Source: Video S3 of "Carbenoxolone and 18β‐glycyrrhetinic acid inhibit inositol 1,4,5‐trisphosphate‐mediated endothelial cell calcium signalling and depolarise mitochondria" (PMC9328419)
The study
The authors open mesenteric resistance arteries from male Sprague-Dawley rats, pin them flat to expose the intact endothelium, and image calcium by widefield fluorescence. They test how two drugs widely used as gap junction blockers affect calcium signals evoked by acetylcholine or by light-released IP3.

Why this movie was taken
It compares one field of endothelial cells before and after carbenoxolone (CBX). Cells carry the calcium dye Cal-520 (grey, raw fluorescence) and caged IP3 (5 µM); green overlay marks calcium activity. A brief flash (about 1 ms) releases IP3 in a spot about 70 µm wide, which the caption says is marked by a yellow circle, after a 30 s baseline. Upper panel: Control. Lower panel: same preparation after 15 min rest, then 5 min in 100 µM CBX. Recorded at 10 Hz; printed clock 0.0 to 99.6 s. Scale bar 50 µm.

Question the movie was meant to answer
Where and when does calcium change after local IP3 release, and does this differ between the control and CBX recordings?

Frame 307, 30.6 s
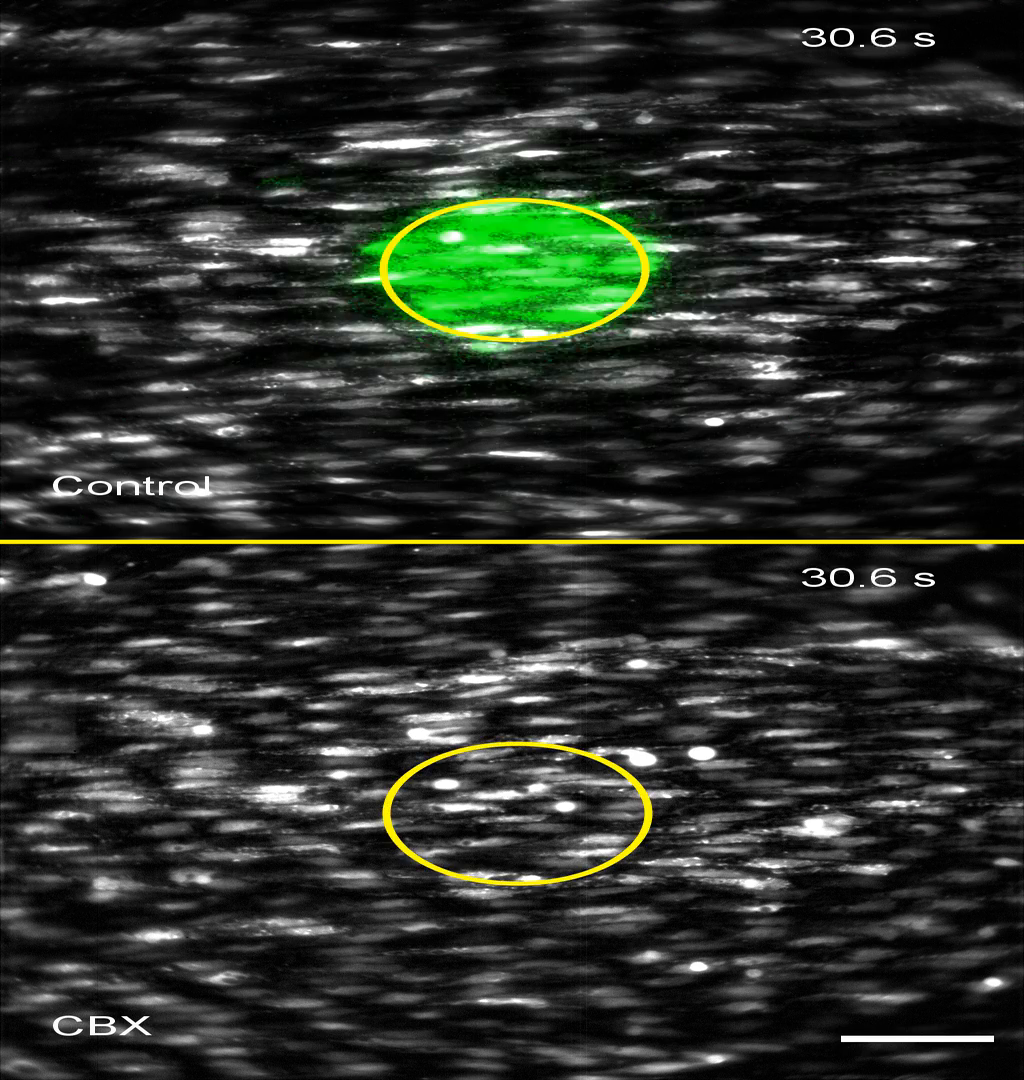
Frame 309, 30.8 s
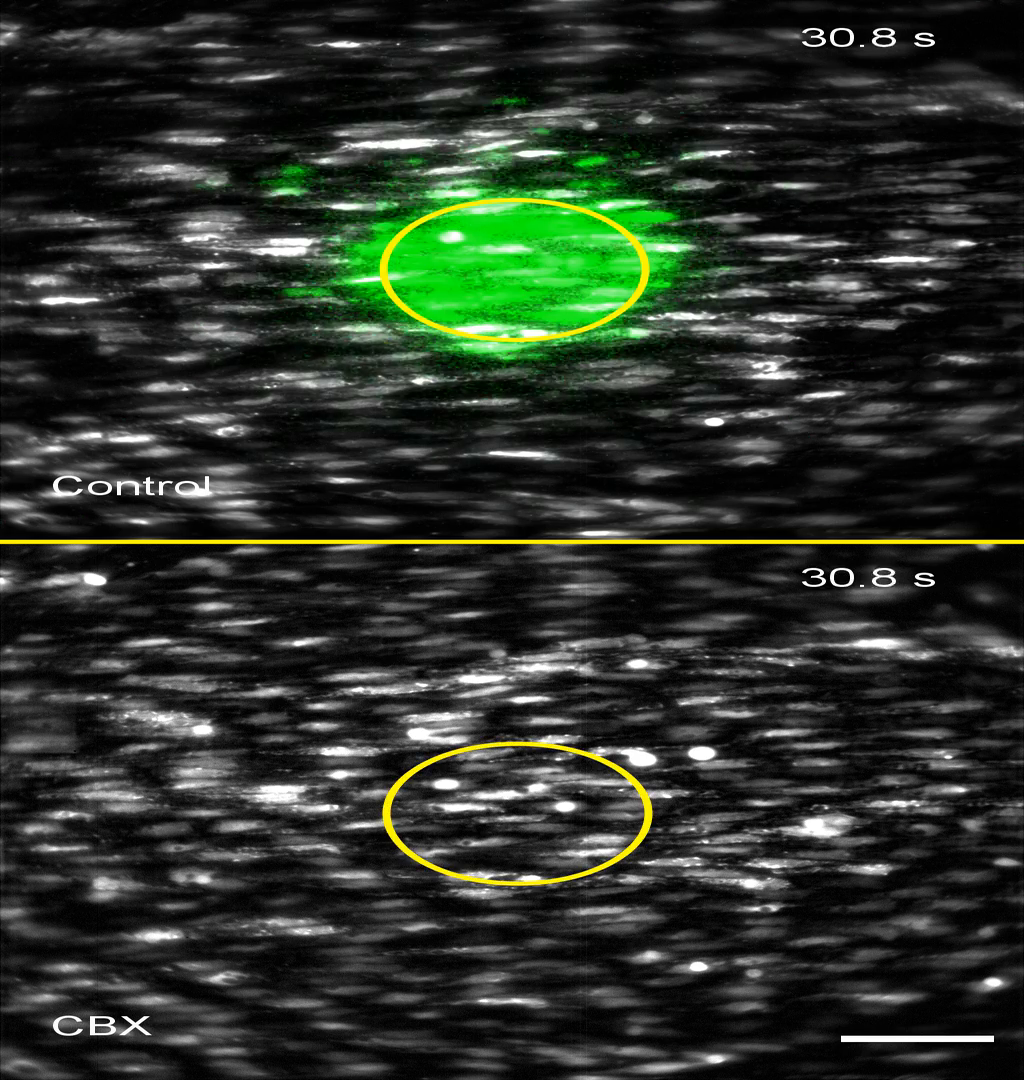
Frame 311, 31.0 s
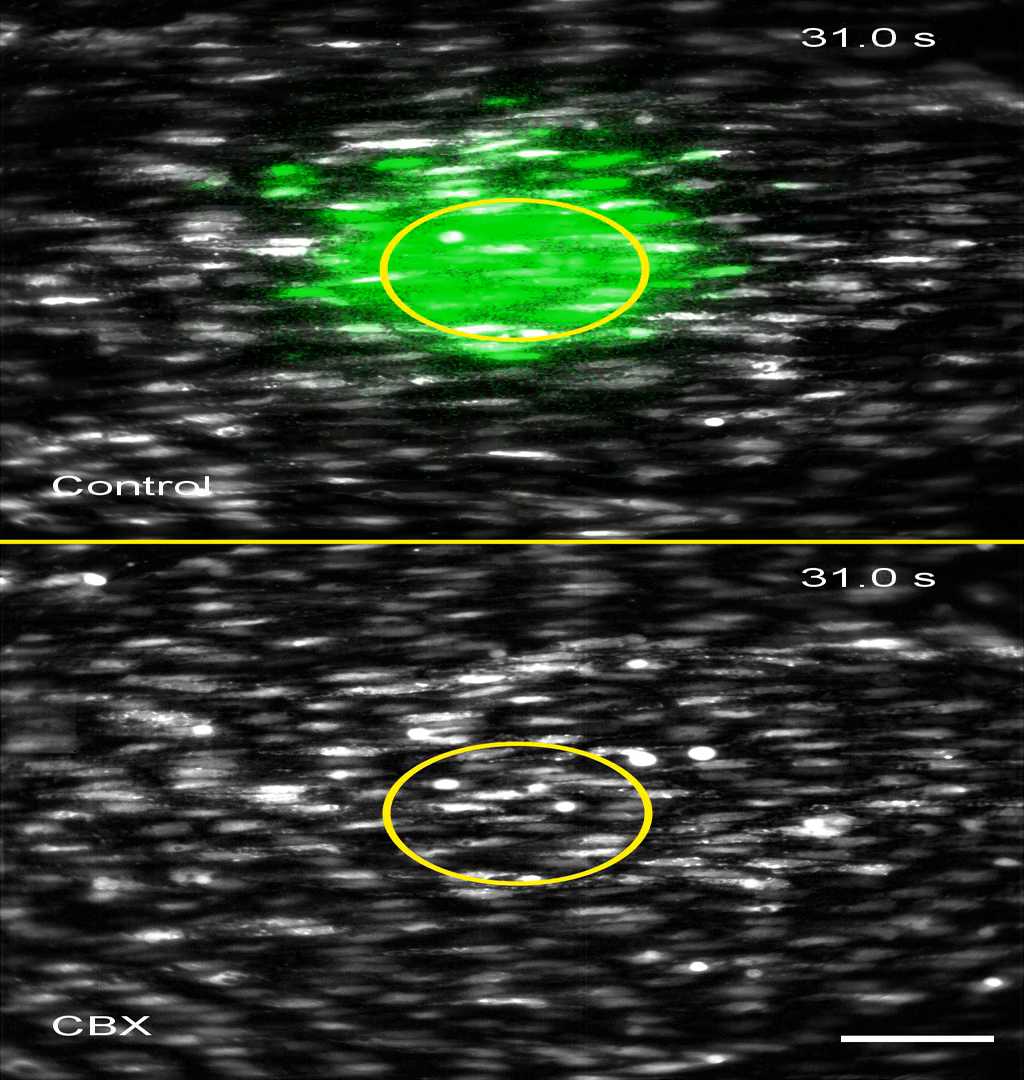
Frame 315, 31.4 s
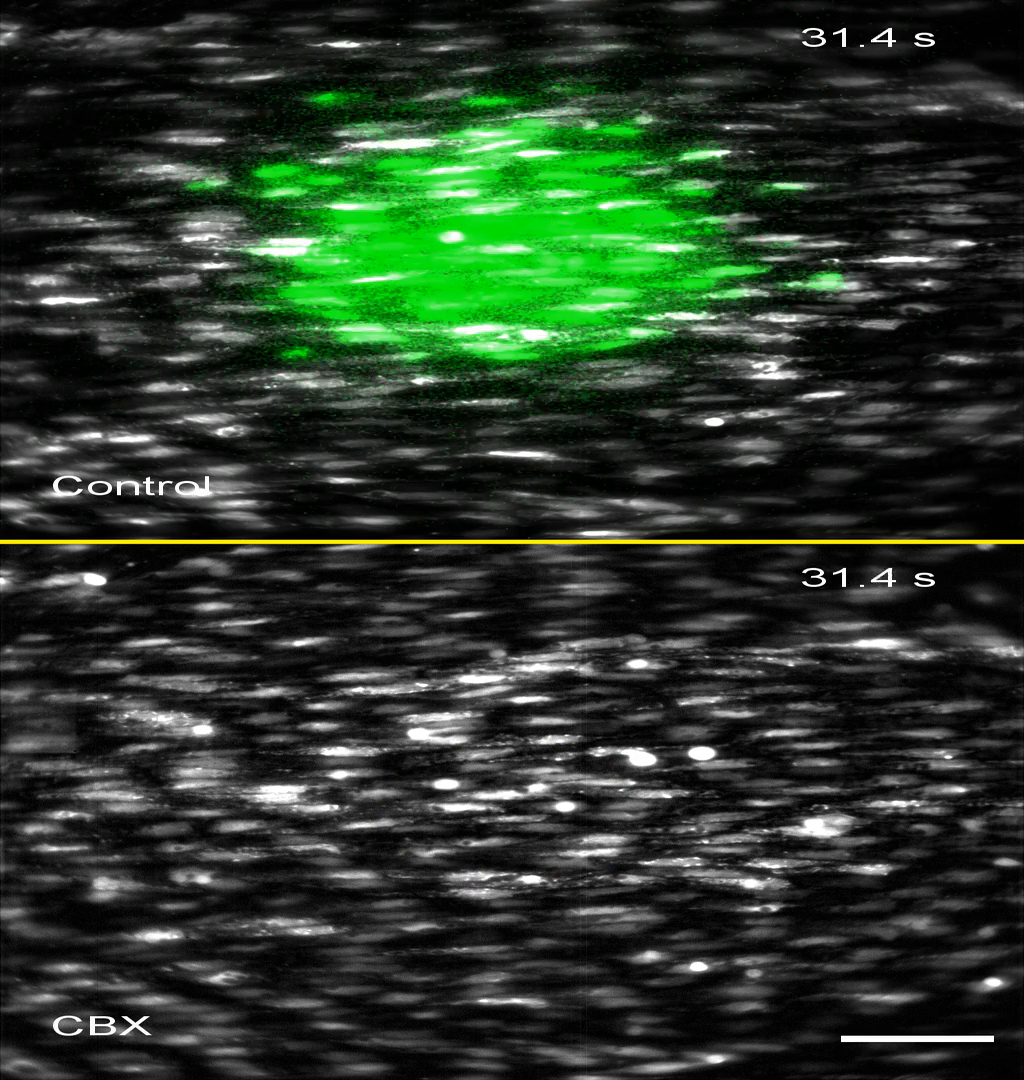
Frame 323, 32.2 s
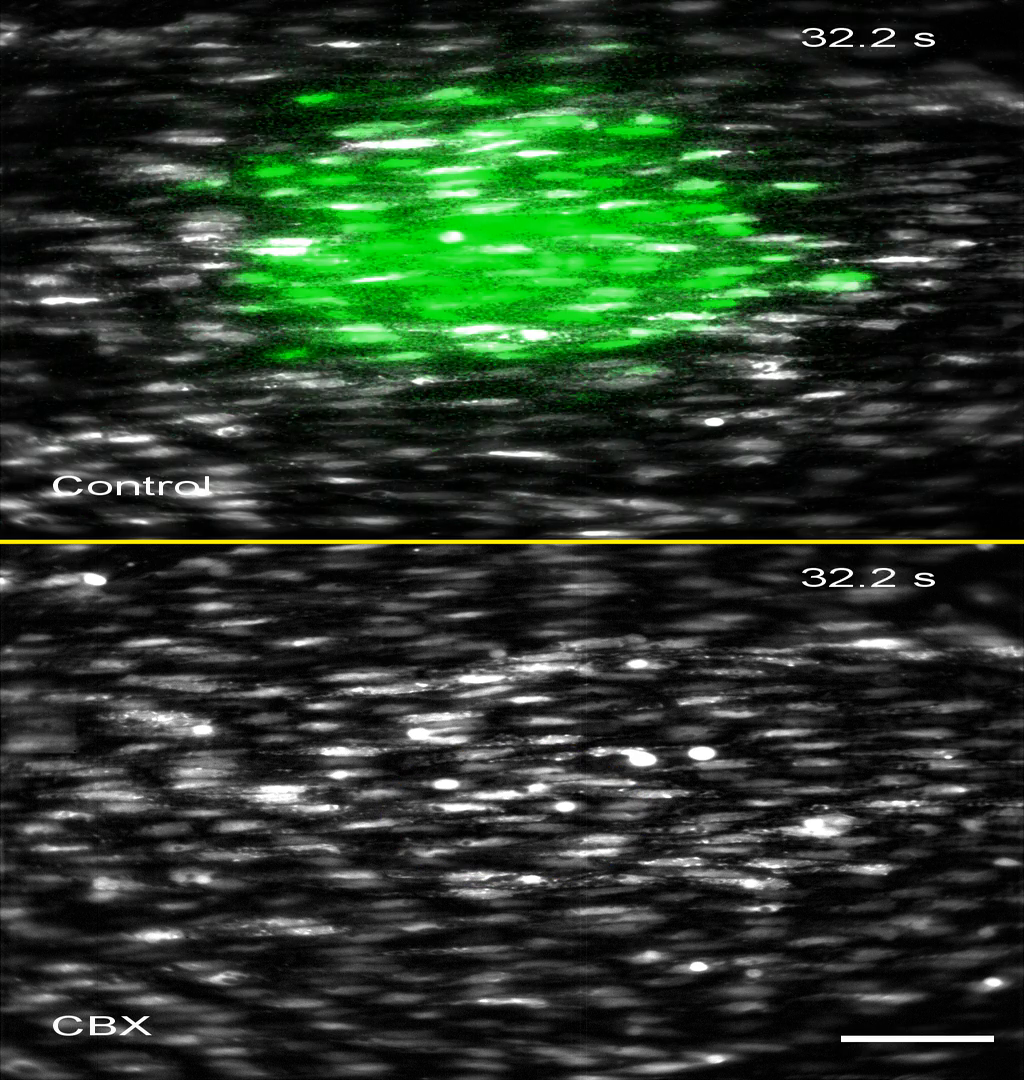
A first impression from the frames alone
After CBX the flashed cells themselves fail, so the defect lies at or before store release rather than only in spread. Frames: control flashed cells go from no overlay at 30.4 s to dense overlay at 30.6 s. After CBX, no cell inside or outside the spot shows overlay in any sampled frame to 99.6 s. Established: flashed cells receive IP3 directly, so closing gap junctions alone should spare them. Inference: CBX probably impairs IP3 receptors, store content or the mitochondrial support for release. Failed uncaging in this run, or loss of caged IP3, would look the same. Spread under CBX was never tested.

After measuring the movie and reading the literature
Carbenoxolone depresses the directly stimulated cells themselves
After the supposed gap junction blocker carbenoxolone, artery-lining cells given IP3 directly by a light flash show no displayed calcium signal in this movie and only a weak one in the paper's traces, so the drug weakens calcium release itself; this is the source paper's own main result.

First, what could not be tested. The movie's grey layer is a frozen picture: most lower-panel frame steps are exactly identical. Raw Cal-520 after carbenoxolone therefore cannot be read, and there is only one CBX uncaging movie.

The observation holds. In control, overlay coverage of the flashed spot goes from 0 to 0.99 between frames 305 and 307, and the surrounding ring reaches 0.90 by frame 331. After CBX, coverage is 0 in spot and rings throughout.

'The flashed cells fail' is too strong. The paper's traces show a small rise the movie does not display: dF/F0 falls from 0.61 to 0.12 in five of five arteries, yet 15 of 21 flashed cells on average still count as active, and 17 of 18 in the washout series. The cells are depressed, not silent.

The interpretation, that the defect lies at or before release rather than only in spread, is supported by the paper as a whole. Flashed cells receive IP3 directly, so closing gap junctions alone should spare them. 18betaGA does much the same in S4 (at most about 0.1 coverage at once, 16% of the spot ever green), while a second flash without drug works in S2. Washout restores the CBX response in part, 0.48 against 0.67; ACh responses fall too; store content is unchanged; most cells stay viable. Failed photolysis could explain this one run but hardly the series.

The cause is not settled. Of the reader's three candidates, store depletion is least likely. Receptor block and loss of mitochondrial support are not separated: CBX depolarises mitochondria (S5; Figure 9), and mitochondrial inhibitors suppress IP3-linked signals here. The authors prefer receptor block on timing. Photolysis under drug and a flash without caged IP3 under drug were not found.

None of this is new. It is in the source paper's title and abstract, and the same group later cites it as a reason not to use these drugs.

One loose end remains. Some drug remnants rise slowly: about 8 s to peak in S4 against about 1 s in control, and no spike in the CBX example averages, whereas a weak flash keeps a small sharp spike. But shorter 18betaGA exposures keep a sharp rise, at least one CBX cell rises fast, and Figure 7a shows no response. I give a real change of shape 20%; comparing rise times at matched amplitude in raw traces would test it.

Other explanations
1. Failed flash or lost caged IP3 in this run: cannot be excluded from S3. Against it as the general cause: rise at the arrow and washout recovery, n = 5. About 3%.
2. Drug lowers photolysis (for example by absorbing light): untested; but ACh responses, which need no flash, also fall (0.29 to 0.04, n = 5). About 2%.
3. Response hidden by the display threshold: true for the small remnant, false for a normal response.
4. Empty store: Figure 8e shows no change. About 3%.
5. Cell death: Figure S1 and washout argue against, although one of five CBX washout preparations reached about 8.5% propidium iodide-positive cells. About 1%.
6. Gap junction closure alone: should spare flashed cells, so rejected as the sole cause. An added block of spread under CBX is untested.
7. Higher resting Ca2+ shrinking dF/F0: the authors mention irreversible rises in some cells on longer exposure; may contribute, unlikely to explain a five-fold fall.
8. Mitochondrial depolarisation as the cause: uncoupler or rotenone suppress IP3-linked events in this tissue; not separated from receptor block.

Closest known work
PMC9328419 (source, opened): same finding, same movie. Nothing in the core claim is left as new; only the untested question of response shape.
PMC12243451 (2025, opened by passages): same group cites it as IP3R inhibition and mitochondrial depolarisation; Gap27 leaves initial response and wave intact.
PMC6891240 (2019, opened by passages): H2O2 depolarises mitochondria and cuts the caged-IP3 response by 22%; CCCP with oligomycin suppresses ACh signals; other agent, smaller effect.
PMC6341391 (2018, opened by passages): CCCP and rotenone suppress basal IP3R events, store content unchanged by rotenone; flashes without caged IP3 evoked no detectable Ca2+ response (no drug).
PMC3146487 (2011, opened by passages): CBX blocks Ca2+ signals in isolated ganglion cells, attributed to L-type channels.
PMC8549702 (2021, opened by passages): CBX promotes permeability transition in isolated liver mitochondria; IP3 not tested in the passages read.

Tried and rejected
Reading raw CBX fluorescence from grey: impossible, panel is a still. Searching for sub-threshold green in CBX: none in the spot. Coloured pixels near the spot: erased circle. Panel brightness difference: not usable, display scaling unknown. Scripts in checks stopped early; the missing parts were rerun, except local patch registration, so cell-by-cell matching between panels was not done. Searches found no earlier report of CBX blocking caged-IP3 release and none matching slowed uncaging kinetics; they cover titles and abstracts of open papers only.

